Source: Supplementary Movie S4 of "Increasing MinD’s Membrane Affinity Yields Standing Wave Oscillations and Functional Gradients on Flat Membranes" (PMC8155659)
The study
The authors rebuild the E. coli Min system from purified proteins, without cells, on flat supported lipid bilayers (DOPC/DOPG) with ATP. They lengthen the membrane targeting sequence of the ATPase MinD and test how this affects membrane binding and the patterns MinD forms with its activating protein MinE.

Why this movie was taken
It adds a generic peripheral membrane protein to the mutant system. MinD Ins3 carries three extra amino acids (AKI) in its membrane targeting sequence, designed to raise membrane affinity. Left: eGFP-MinD Ins3 (green). Middle: 2xMTS-MreB-mCherry (magenta), mCherry fused to two copies of the MreB membrane targeting sequence. Right: merge. Brighter means more of that labelled protein. MinE-His is present but unlabelled. Concentrations: 250 nM MinD Ins3 (20% eGFP-labelled), 1 µM MinE-His, 1 µM mCherry protein. Confocal imaging; the printed clock runs from 00:00 to 10:00 min over 301 frames (about 2 s apart if evenly spaced). Scale bar 50 µm.

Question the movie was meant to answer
How are mutant MinD and the membrane-anchored mCherry protein distributed on the membrane relative to each other, and does this change over time?

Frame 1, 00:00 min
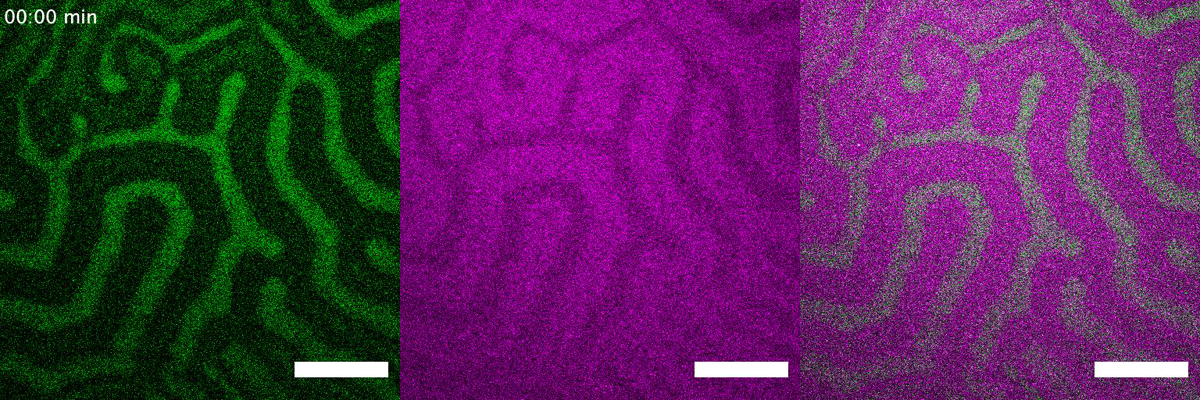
MinD with ATP dimerises and inserts its C-terminal amphipathic helix, the membrane targeting sequence, into the lipid bilayer, where it recruits more MinD and MinE. MinE stimulates MinD's ATPase, so the dimer falls apart and MinD returns to solution to exchange nucleotide and rebind. This cycle of cooperative attachment and MinE-driven release, fuelled by ATP, patterns a uniform membrane; with wild-type proteins on flat bilayers it typically gives travelling waves. MinD Ins3 should hold the membrane more tightly, which probably shifts that balance. The mCherry construct has no known specific interaction with MinD or MinE and binds the bilayer through its own two helices, so it tests whether the Min pattern can redistribute a bystander.

The system is already self-organised: MinD Ins3 occupies branching, blunt-ended bands roughly 10 µm wide, separated by MinD-poor membrane, in a labyrinth with one curled end. The mCherry protein forms the inverse pattern, dimmer along the MinD bands and brighter between them. Its depletion is only partial, so many anchors probably remain under MinD. Fluorescence bleed-through would instead brighten the bands in both channels; competition for membrane space or transport driven by MinDE fluxes could explain the exclusion. One frame cannot show whether the bands travel or stand still.

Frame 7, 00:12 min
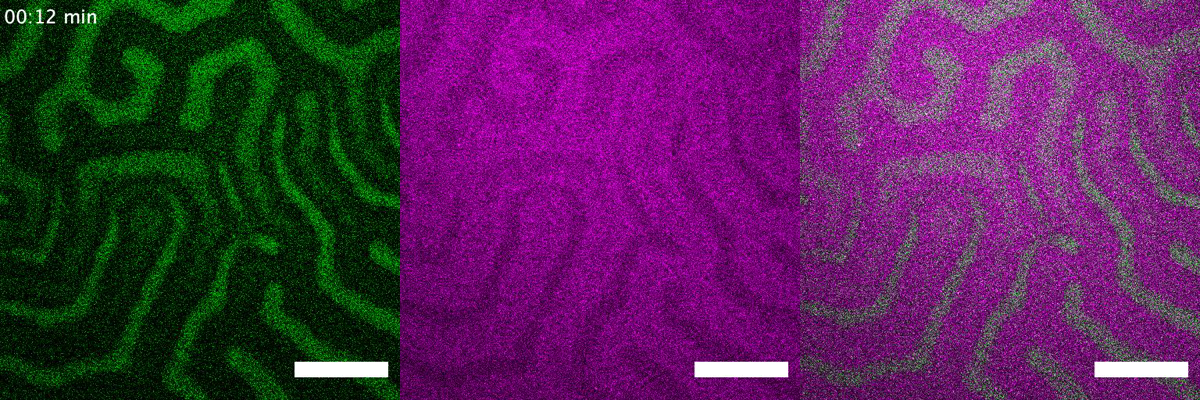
MinD Ins3 is swapping sites on the bilayer: it leaves its existing bands while fresh MinD fills the MinD-poor membrane between them. The old bands do not glide; they narrow from both flanks, break at junctions and vanish nearly in place, while faint broad bands brighten in the adjacent gaps. For a few seconds old and new bands lie side by side with a cleared strip between them, so this looks like a standing-wave oscillation rather than a travelling front or a static labyrinth.

Unlabelled MinE probably concentrates at band edges and strips MinD there, and the released, recharged MinD rebinds where MinE has become scarce. The switch is not synchronous: the upper membrane has largely inverted, while the lower bands are mostly still thinning.

The mCherry anchor follows within seconds, refilling the vanished bands and dimming faintly under the new ones. Its exclusion is therefore reversible and tracks current MinD occupancy, which argues against fixed membrane defects.

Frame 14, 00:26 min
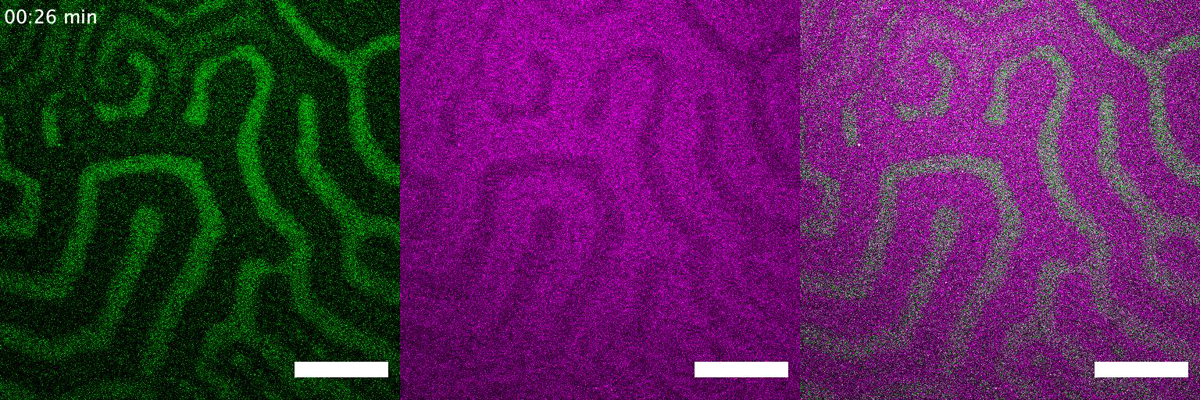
MinD Ins3 all but completes the exchange across the lower membrane while the upper left, which had switched earlier, begins its next one. The last old bands shrink toward their midlines and fade, leaving by 00:26 only faint remnants at the lower right. Replacement bands start as broad, faint zones in the gaps, then brighten and sharpen. They bend around the tips of the dying bands and fuse into new forks, so each pattern is laid down as a negative of the last.

Around the curl, MinD is already thinning again with faint bands appearing beside it. The bands hardly move, but the timing of the switch passes across the field, roughly from upper left to lower right. This supports a standing oscillation with a phase gradient, probably because neighbouring patches are coupled by diffusing MinD and MinE.

The mCherry anchor now dims along the new lower bands and has recovered at the abandoned sites, so its exclusion reverses with each local switch.

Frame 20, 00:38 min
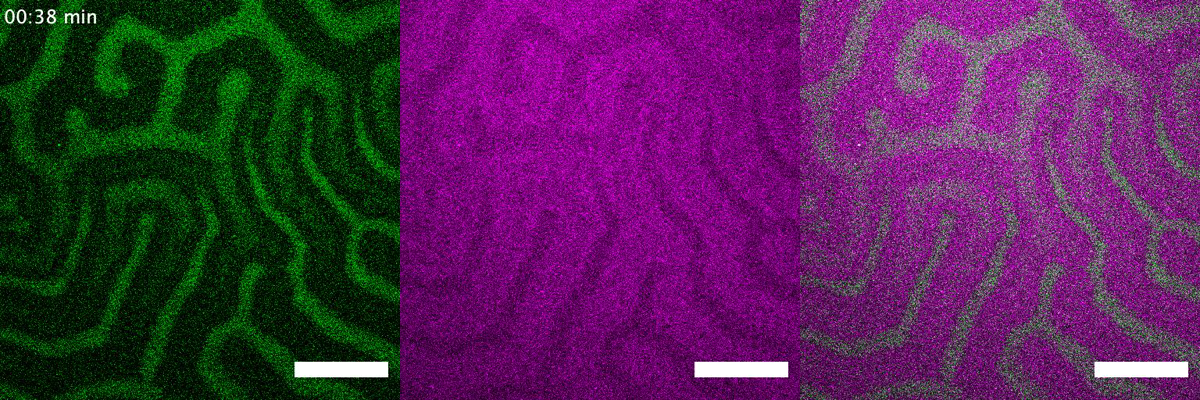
MinD Ins3 has now made its second site exchange across the upper membrane, roughly 26 s after the first, and the switch is spreading into the lower bands. Around the curl, the old bands break into islands. One thick blunt end outlasts the band behind it and disappears only by 00:38, perhaps because MinD was densest there. Between these remnants, broad faint zones appear and consolidate by 00:36 into a connected network.

The central arch then follows: it thins from both flanks and is lost first across its top, while new MinD collects above it and, a few seconds later, beneath it. The long band to its right is consumed from its upper end downward, as expected if the phase of the oscillation, rather than the band itself, travels. Its narrow remainder stays bright, consistent with MinE stripping MinD from the edges inward.

The mCherry anchor is still clearly depleted along these dense remnants but only weakly under the young upper bands. The difference persists where young and old bands carry equal MinD, so density alone does not explain it; the anchor probably needs a few seconds to leave a newly occupied site.

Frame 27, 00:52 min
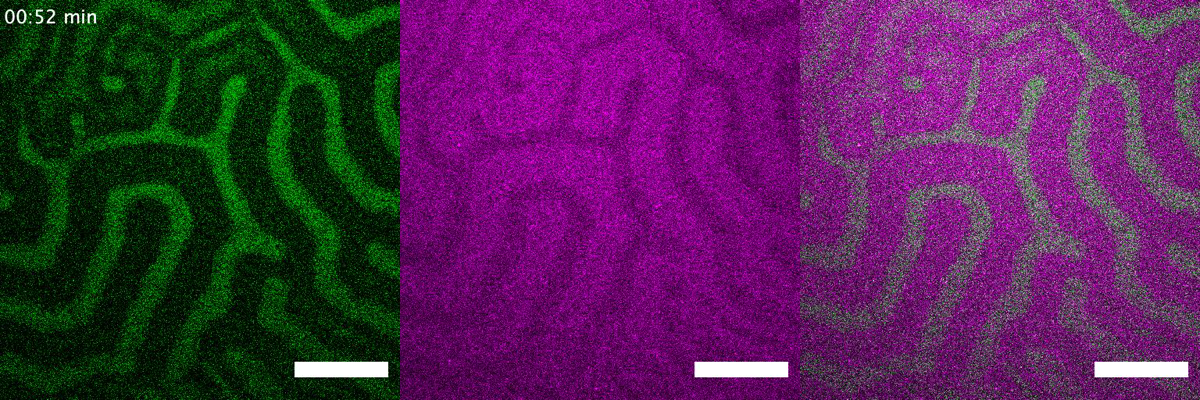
MinD Ins3 finishes its second site exchange toward the lower right just as the upper left starts its third, about 26 s after its last, so the oscillation keeps its rhythm and phase order. The old long bands, ring and lower fork thin to threads and are lost between about 00:40 and 00:50, latest at the lower right. MinD entering the gaps first forms wide, dim zones, then sharpens into dense bands, including a new fork with a short blunt arm.

From about 00:48, MinD thins around the curl. By 00:52 the curl has broken up, leaving its blunt tip as an island among faint new bands, while the strut to its right has narrowed and come away at its top but still joins the band below. Blunt ends outlast their bands again, perhaps because MinE clears them more slowly.

The mCherry anchor, barely dimmed under the upper network at 00:38, becomes clearly depleted there as MinD condenses, then refills around the dissolving curl. It trails MinD by about 2-3 s, which accounts for most of the weaker exclusion under young bands. Following the same bands over time therefore links exclusion to MinD density with a short delay, though it does not show whether crowding or MinDE-driven transport causes it.

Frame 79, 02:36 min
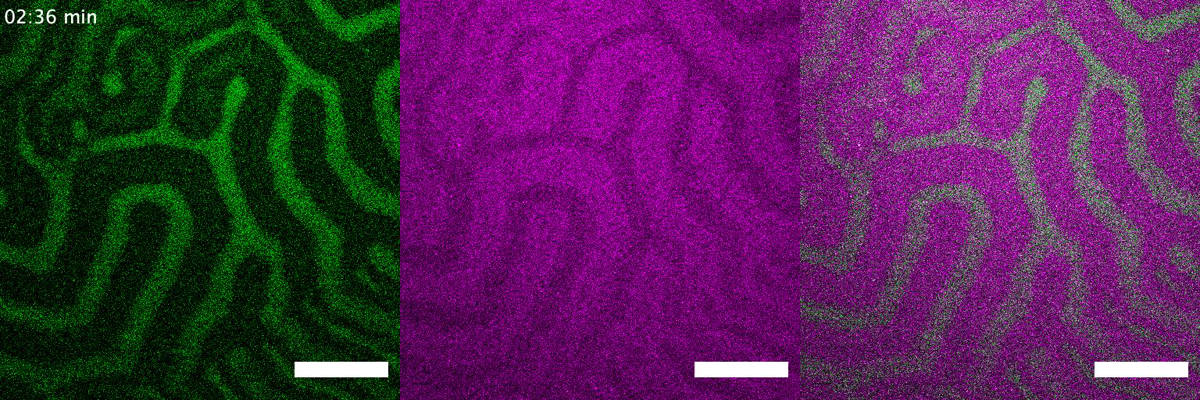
MinD Ins3 has returned to almost the same pattern as at 00:52, so the bilayer is alternating between two complementary band networks rather than inventing a new one at each switch. The same network also reappears at 01:44. In between, MinD occupies the gaps, forming a curl and a long hook by 01:56-02:04, then refills the original arch, strut and forks by 02:24. That makes a full cycle about 52 s and each swap about 26 s. The upper-left-to-lower-right phase order persists.

This spatial memory probably arises because MinE-rich remnants delay rebinding where MinD was just lost, so each network templates its negative. The memory is not perfect: the lower fork's blunt arm has now fused with the band below it, suggesting slow remodelling at band ends.

The mCherry anchor is again partly depleted along the restored bands, having followed the alternate network in between. Its exclusion has neither built up nor faded noticeably over two cycles, so it still redistributes reversibly.

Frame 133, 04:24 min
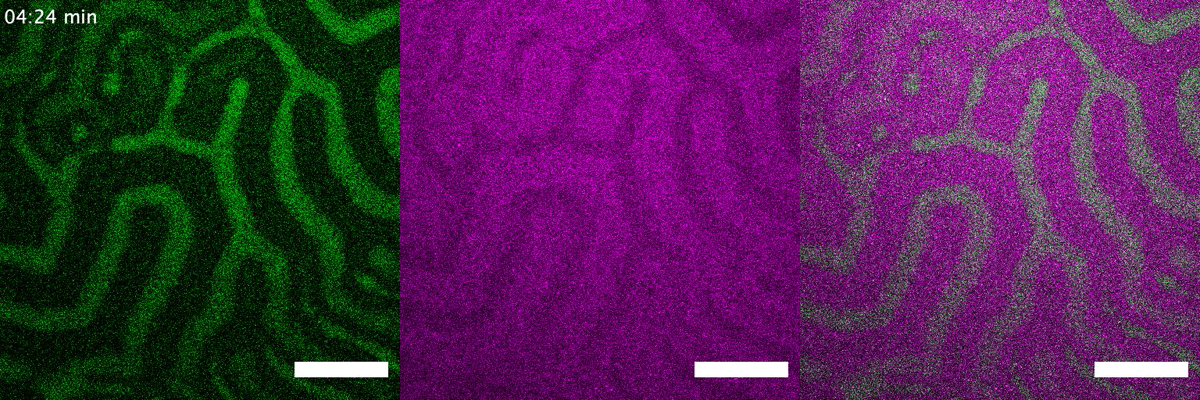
MinD Ins3 keeps alternating between the same two band networks, and two more cycles return the arch, strut and central fork to nearly their 02:36 positions. That puts the period at about 54 s, close to my 52 s estimate. The upper left still switches first and the lower right last.

Within each cycle, MinD builds up at a site more slowly than it leaves. The hook is faint at 03:34, needs about 16 s to rise from near-empty to nearly full (by about 03:47), stays dense for some 12 s, then empties in about 11 s, leaving its blunt tip as an island at 04:04. Gradual filling fits membrane that must first be cleared of MinE before cooperative MinD binding takes hold; the quicker loss fits MinE sweeping inward from the band edges. Tighter Ins3 binding therefore does not make release the slow step here.

The memory remains imperfect: the roof above the strut now has a stronger upward branch, the band at the right margin ends bluntly, and short pieces have rearranged at the lower right, while the central layout persists.

The mCherry anchor remains partly excluded from dense bands with similar contrast, so repeated cycling has not sorted it permanently.

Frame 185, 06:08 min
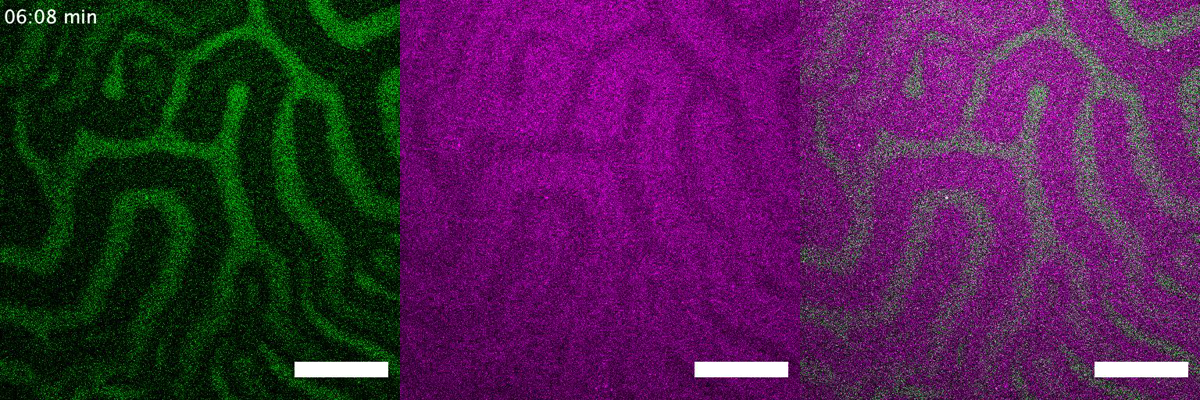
MinD Ins3 is still alternating between the same two networks, and two more cycles return the arch, strut and curved bands almost to their 04:24 sites. The 05:16 pattern recurs at 06:08, giving a period of about 52 s. With no visible slowing after six minutes, ATP is probably not yet limiting.

The return is not exact, however. Each cycle lays the central and upper-right bands down about half a micrometre or more further on, toward the side that switches later, so they now lie about 5 µm from their 00:52 sites while fixed specks have not moved. The layout is remembered relative to the previous bands, not to points on the bilayer.

The latest cycle repeats the slow filling and quicker loss. MinD in the hook is faint at 05:22, broad by 05:28 and fully dense only around 05:36. It then thins to a thread with a blunt tip by 05:48 and is gone by 05:56. Its tip returns to nearly the same place, so the memory includes band ends, although the lower-right pieces keep rearranging.

The mCherry anchor dims under the hook and refills after MinD leaves, with similarly partial contrast. Refilling within seconds could reflect lateral diffusion across a narrow band or rebinding from solution; this movie cannot separate them.

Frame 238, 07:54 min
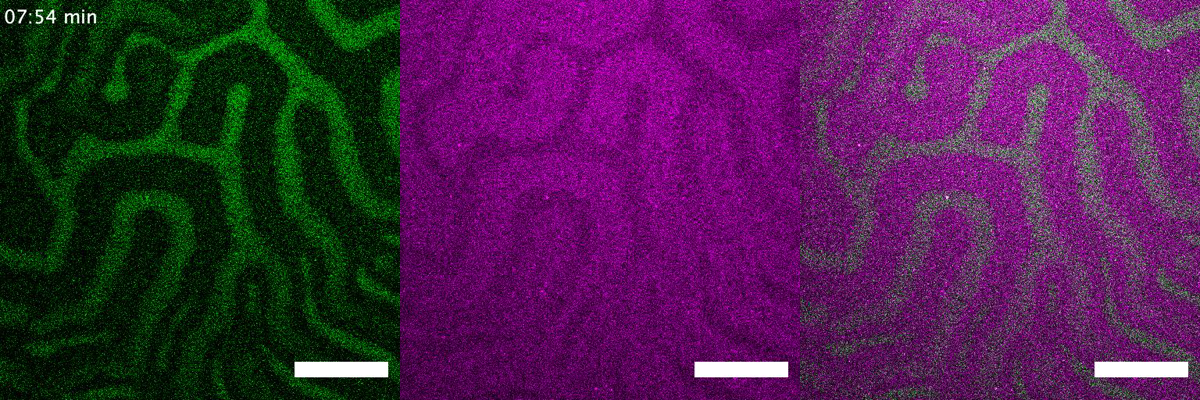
MinD Ins3 is still in its two-network oscillation, and two more cycles restore the arch, strut and central bands nearly to their 06:08 sites. The arch pattern also recurs at 07:02, giving about 53 s per cycle. The curl, down to an isolated tip at 06:08, is still joined to the arch now, so this is a slightly earlier phase rather than a new layout.

The latest cycle suggests how band ends are remembered. At 07:08, incoming MinD forms a faint arc around the strut's tip before the strut is gone, and by 07:16 that arc is the hook. As the hook dies at 07:40, the strut regrows in the space it enclosed. Each end therefore shapes its replacement, probably through the MinE-rich rim around dying bands. The lower right still reshuffles short pieces, perhaps because less stable junctions there are copied less faithfully.

The mCherry anchor dims under the hook as MinD condenses (07:22-07:28) and recovers afterwards, again only partly excluded.

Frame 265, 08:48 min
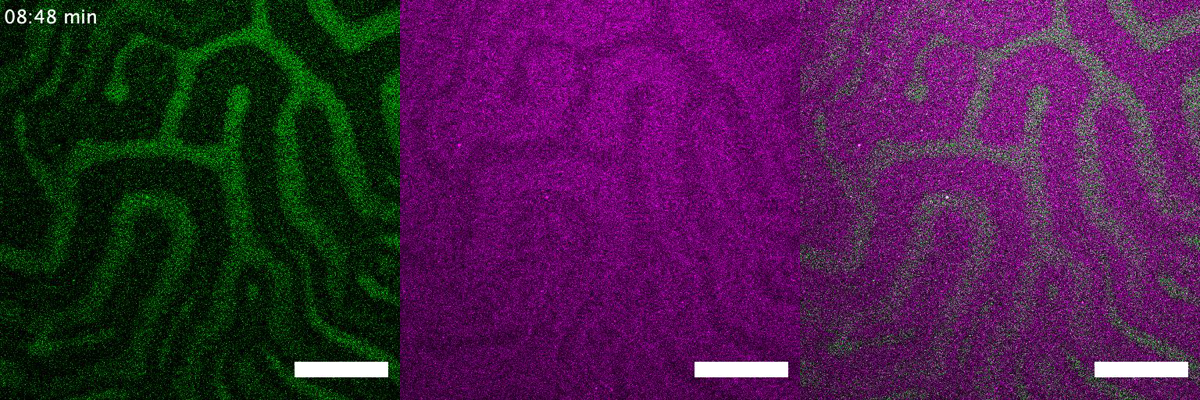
MinD Ins3 completes another full oscillation and rebuilds the arch, strut and hairpin to its right within about a micrometre of their 07:54 sites, about 54 s later, so neither the rhythm nor the central layout has visibly run down.

The hairpin shows that templating at band ends works both ways. Its crest and arms thin and come apart by 08:12, while MinD fills the space they enclosed, forming a blunt-ended band by 08:20. As that band thins at 08:40, the hairpin reforms around it. The strut and hook trade places similarly, fitting rebinding outside MinE-rich remnants.

Blunt ends outlast their necks but not necessarily the whole band. The hook's tip is still dense at 08:30 when its bend is a thread. The strut pinches below its tip at 08:08, leaving the tip briefly isolated, yet that tip is gone by 08:12 while the lower stem remains, so local phase probably matters too.

The mCherry anchor is clearest in its depletion along the dense strut around 08:00 and weak under young bands at 08:40, even where these carry as much MinD as the older bands. Its exclusion stays partial and reversible, following MinD with a short delay.

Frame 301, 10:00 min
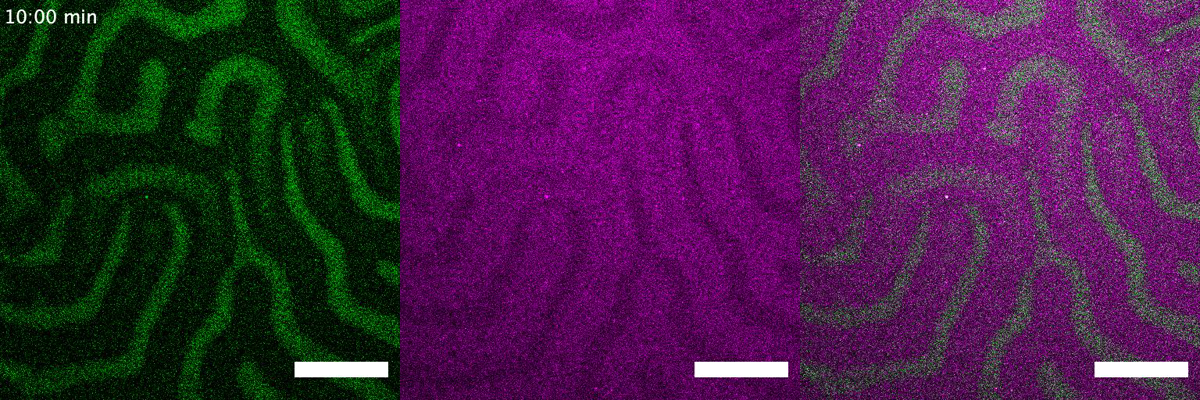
MinD Ins3 is partway through another exchange as the movie ends, about a third of a cycle past its 08:48 phase. The arch network returned by 09:40, and the hook seen at 09:08 is back at 10:00 in a slightly earlier phase, so the period is still roughly 52-54 s. ATP and active protein therefore still sustain the rhythm after about eleven cycles. The layout has kept its shape but crept: the central bands now form about 8 µm from where they stood at 00:52.

The latest switch shows phase and local geometry acting together. MinD leaves the hairpin's crest by 09:54 while both arms remain, and by 10:00 a faint new band rises between them. The strut's neck pinches before its tip at 09:54, yet the tip is gone by 10:00 while its lower stem persists, so end effects probably only briefly delay the passing phase.

The mCherry anchor is now most depleted along the narrow older bands below and only weakly under the young hook, as its short lag behind MinD predicts. Across ten minutes it stays partly excluded and oscillates opposite to MinD. In other work the same kind of anchor is displaced by competition for membrane sites, whereas net transport was seen for lipid-anchored protein that cannot detach (PMC6158289). Competition is therefore the likelier cause here, though this movie does not test it.

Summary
ATP-bound MinD Ins3 dimerises and attaches cooperatively to the bilayer; unlabelled MinE triggers ATP hydrolysis and release. Here that cycle produced a standing oscillation between two complementary labyrinths. At 00:00 MinD occupied branched bands. These thinned and broke up while MinD filled the gaps; the upper membrane had its alternate network by about 00:12, the lower by about 00:26, and the first layout was back by 00:52. About eleven cycles followed with a period of 52-54 s, so ATP was not visibly limiting by 10:00. At a given site MinD built up over about 16 s and left in about 9 s. The upper left switched first and the lower right about 30 s later, a little more than one swap, probably because neighbouring patches are coupled by diffusing proteins. Bands dissolved and reformed rather than gliding, but each cycle placed the central ones slightly further on, about 8 µm over the movie. MinE-rich remnants probably delay local rebinding, so each network templates its negative. The mCherry anchor dimmed under MinD and recovered when MinD left, about 2-3 s behind it, throughout.

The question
MinD Ins3 and the mCherry anchor are distributed inversely: the anchor is partly depleted under MinD bands and brighter between them. This changes over time because the anchor pattern reverses with every MinD switch. Compare 00:00, 00:26 and 02:36: the lower inverted-U band is depleted of anchor when MinD is dense there, refills when MinD leaves, and is depleted again when it returns. At a site that cycles strongly, the anchor signal swings by roughly a fifth. The relationship persists at 07:54 and 10:00 without obvious strengthening or fading, so no lasting segregation develops. The movie answers distribution and timing clearly but not mechanism. Earlier work explains the displacement of such anchors by competition for membrane sites, and net transport of proteins that cannot detach (PMC6158289). A companion movie of the same MinD mutant with labelled MinE and no mCherry protein also alternates, at about two minutes per cycle, so the anchor is not needed for the oscillation; why the periods differ is not shown.

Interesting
1. Band layout is remembered across cycles yet creeps. Central and upper-right bands shift by about 8 µm while bright specks stay put, which rules out stage drift. The creep runs roughly toward the side that switches later, so the phase gradient may bias where each replacement forms; slow bulk flow is the alternative. Test: reverse or remove flow, and compare creep with phase direction in other fields.

2. The anchor is depleted less under young bands than under older ones carrying the same MinD. A lag of about 2.5 s removes most of this difference, so slow exchange explains it better than density alone. The lag is close to the frame interval, so any delay between channels would shorten it. MinE accumulating on older bands could also contribute. Test: faster simultaneous imaging, labelled MinE, and FRAP of the anchor.

3. Hook and strut, or hairpin and inner band, replace each other at their ends (07:08-07:40, 08:12-08:40). In the companion movie, MinE outlines the retreating edges of MinD bands, but not the growing ones, and lingers as MinD leaves. That fits inhibitory MinE rims setting where MinD returns, though MinE is invisible here. Test: vary MinE concentration or its membrane binding and measure how faithfully each network is copied.

